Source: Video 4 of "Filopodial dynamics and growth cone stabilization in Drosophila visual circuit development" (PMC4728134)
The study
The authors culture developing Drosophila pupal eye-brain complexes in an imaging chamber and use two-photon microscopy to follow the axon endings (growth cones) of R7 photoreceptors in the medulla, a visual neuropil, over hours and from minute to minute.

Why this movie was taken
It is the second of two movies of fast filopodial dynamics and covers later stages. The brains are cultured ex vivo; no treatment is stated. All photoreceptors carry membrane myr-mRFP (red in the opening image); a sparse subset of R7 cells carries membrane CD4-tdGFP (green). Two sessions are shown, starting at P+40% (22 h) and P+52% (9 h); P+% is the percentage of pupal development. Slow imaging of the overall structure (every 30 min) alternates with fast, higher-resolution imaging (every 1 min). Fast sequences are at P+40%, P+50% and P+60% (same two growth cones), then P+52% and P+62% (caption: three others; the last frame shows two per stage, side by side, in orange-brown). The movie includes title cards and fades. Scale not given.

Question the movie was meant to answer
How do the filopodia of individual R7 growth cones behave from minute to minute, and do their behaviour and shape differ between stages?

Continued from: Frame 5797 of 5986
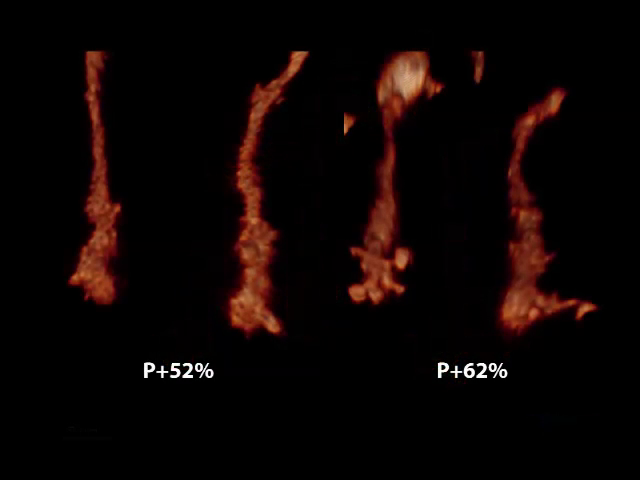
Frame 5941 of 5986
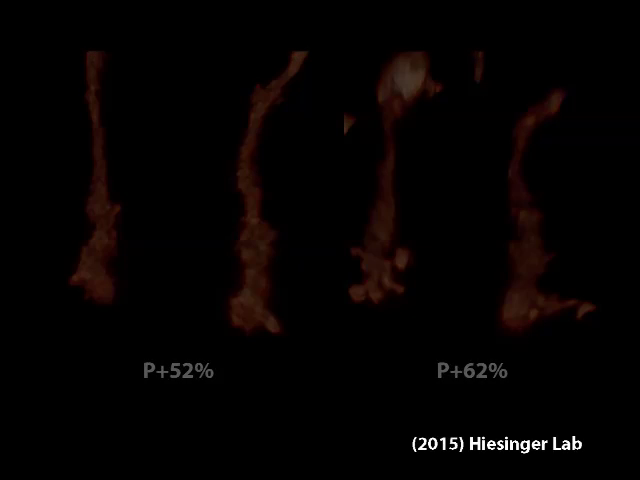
The R7 endings do not change here: all four outlines hold as the picture fades, so the dimming is not loss of membrane label or cell death.

The movie's answer is that R7 endings remodel in two steps while their axons stay anchored. Broad endings with many filopodia, some lasting an hour, first become compact endings with only short-lived ones. By P+60–62%, cells in both cultures keep a few bulb-tipped filopodia, as in the middle cell's knobs and the third cell's sideways process. Probably actin keeps starting new protrusions throughout, and what changes is which ones are stabilised, perhaps by early synaptic assembly on partners. Labelling synaptic proteins, or removing them, would be needed to test that.

One feature stays unexplained: a large bright swelling at the top of the middle axon at P+62%, which grew from a slimmer thickening during the seven-hour interval. A similar swelling on the first pair later disappeared, so it need not mean lasting damage. It may be local membrane build-up, a neighbouring cell in projection or a stressed axon, so a local culture effect cannot be excluded.

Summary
R7 axons stay anchored in their medulla layer while their endings remodel. In the first hour at P+40%, the two followed endings are broad, and some filopodia come and go within minutes while one lasts the hour. After 7 more hours (about P+50%), that filopodium is gone and the endings are compact, with mainly short-lived protrusions. About midway through the next 12 hours, rounded bulbs appear on both cells; by P+60% (hours 21–22) one tips a filopodium about 4 µm long that holds its place through the 59-minute session.

Three other R7 cells start compact at P+52%. Over the next 7 hours they gain thick, blunt or knobbed protrusions, and the clearest of these persist through most of the final hour (P+62%) as finer ones change. One new spike lasts about a minute, whereas a filopodium that appears within a minute lasts at least 16.

Probably actin keeps starting protrusions while adhesion or early synaptic assembly decides which survive; neither was labelled. Compaction was not simple shrinkage, since membrane also spread along the column.

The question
Partly answered: the stage difference is clear by eye, but rates are not measured. At P+40%, broad endings combine rapid turnover with a few hour-long filopodia (frames 649–1393). At P+50–52%, endings are compact and nearly all long filopodia are gone, yet short ones still turn over, many within ten to thirty minutes (1885–2629, 4729). At P+60–62%, a few bulb-tipped filopodia persist while finer ones change (3445, 5521–5761). The comparisons in frames 3505 and 5797 show the shape change, repeated in a second culture.

Only five cells are followed closely, views differ, and one-minute sampling misses faster events. Persistence for hours is supported by the half-hour imaging of the first pair, which could miss a brief replacement. Synapse formation is not tested.

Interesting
1. R7 shafts also make protrusions. A spur between the shafts outlasted the minute-scale P+50% session, then vanished. Filopodial start sites may not be confined to the ending. Confidence: high that they occur, low on function. Test: image F-actin and microtubules along shafts and compare lifetimes with those at endings.

2. A rounded tip does not guarantee survival, and a lasting one is not inert. At P+50%, a slightly swollen process withdrew within about ten minutes (1885–2629). In the later slow imaging, the upper cell's bulb sent out a process and a bulb then sat nearly 3 µm farther out; at P+60% it sprouted a brief spike (2653–3445). Bulbs may form before stabilisation, or relocate. Confidence: moderate, from single examples. Test: track tagged Syd-1 or Liprin-α in every bulb, then remove them and measure lifetimes.

3. R7 axons form large swellings far above the ending. On the first pair one appears late in the first 7-hour gap (1885) and is gone within hours (by about 2653); on the middle axon of the second culture a slim thickening at 4729 grows into a rounded mass by 4777. These could be membrane or transport depots, culture stress or overlapping cells. Confidence: high that they change, low on cause. Test: compare with fixed, uncultured brains and label organelles.

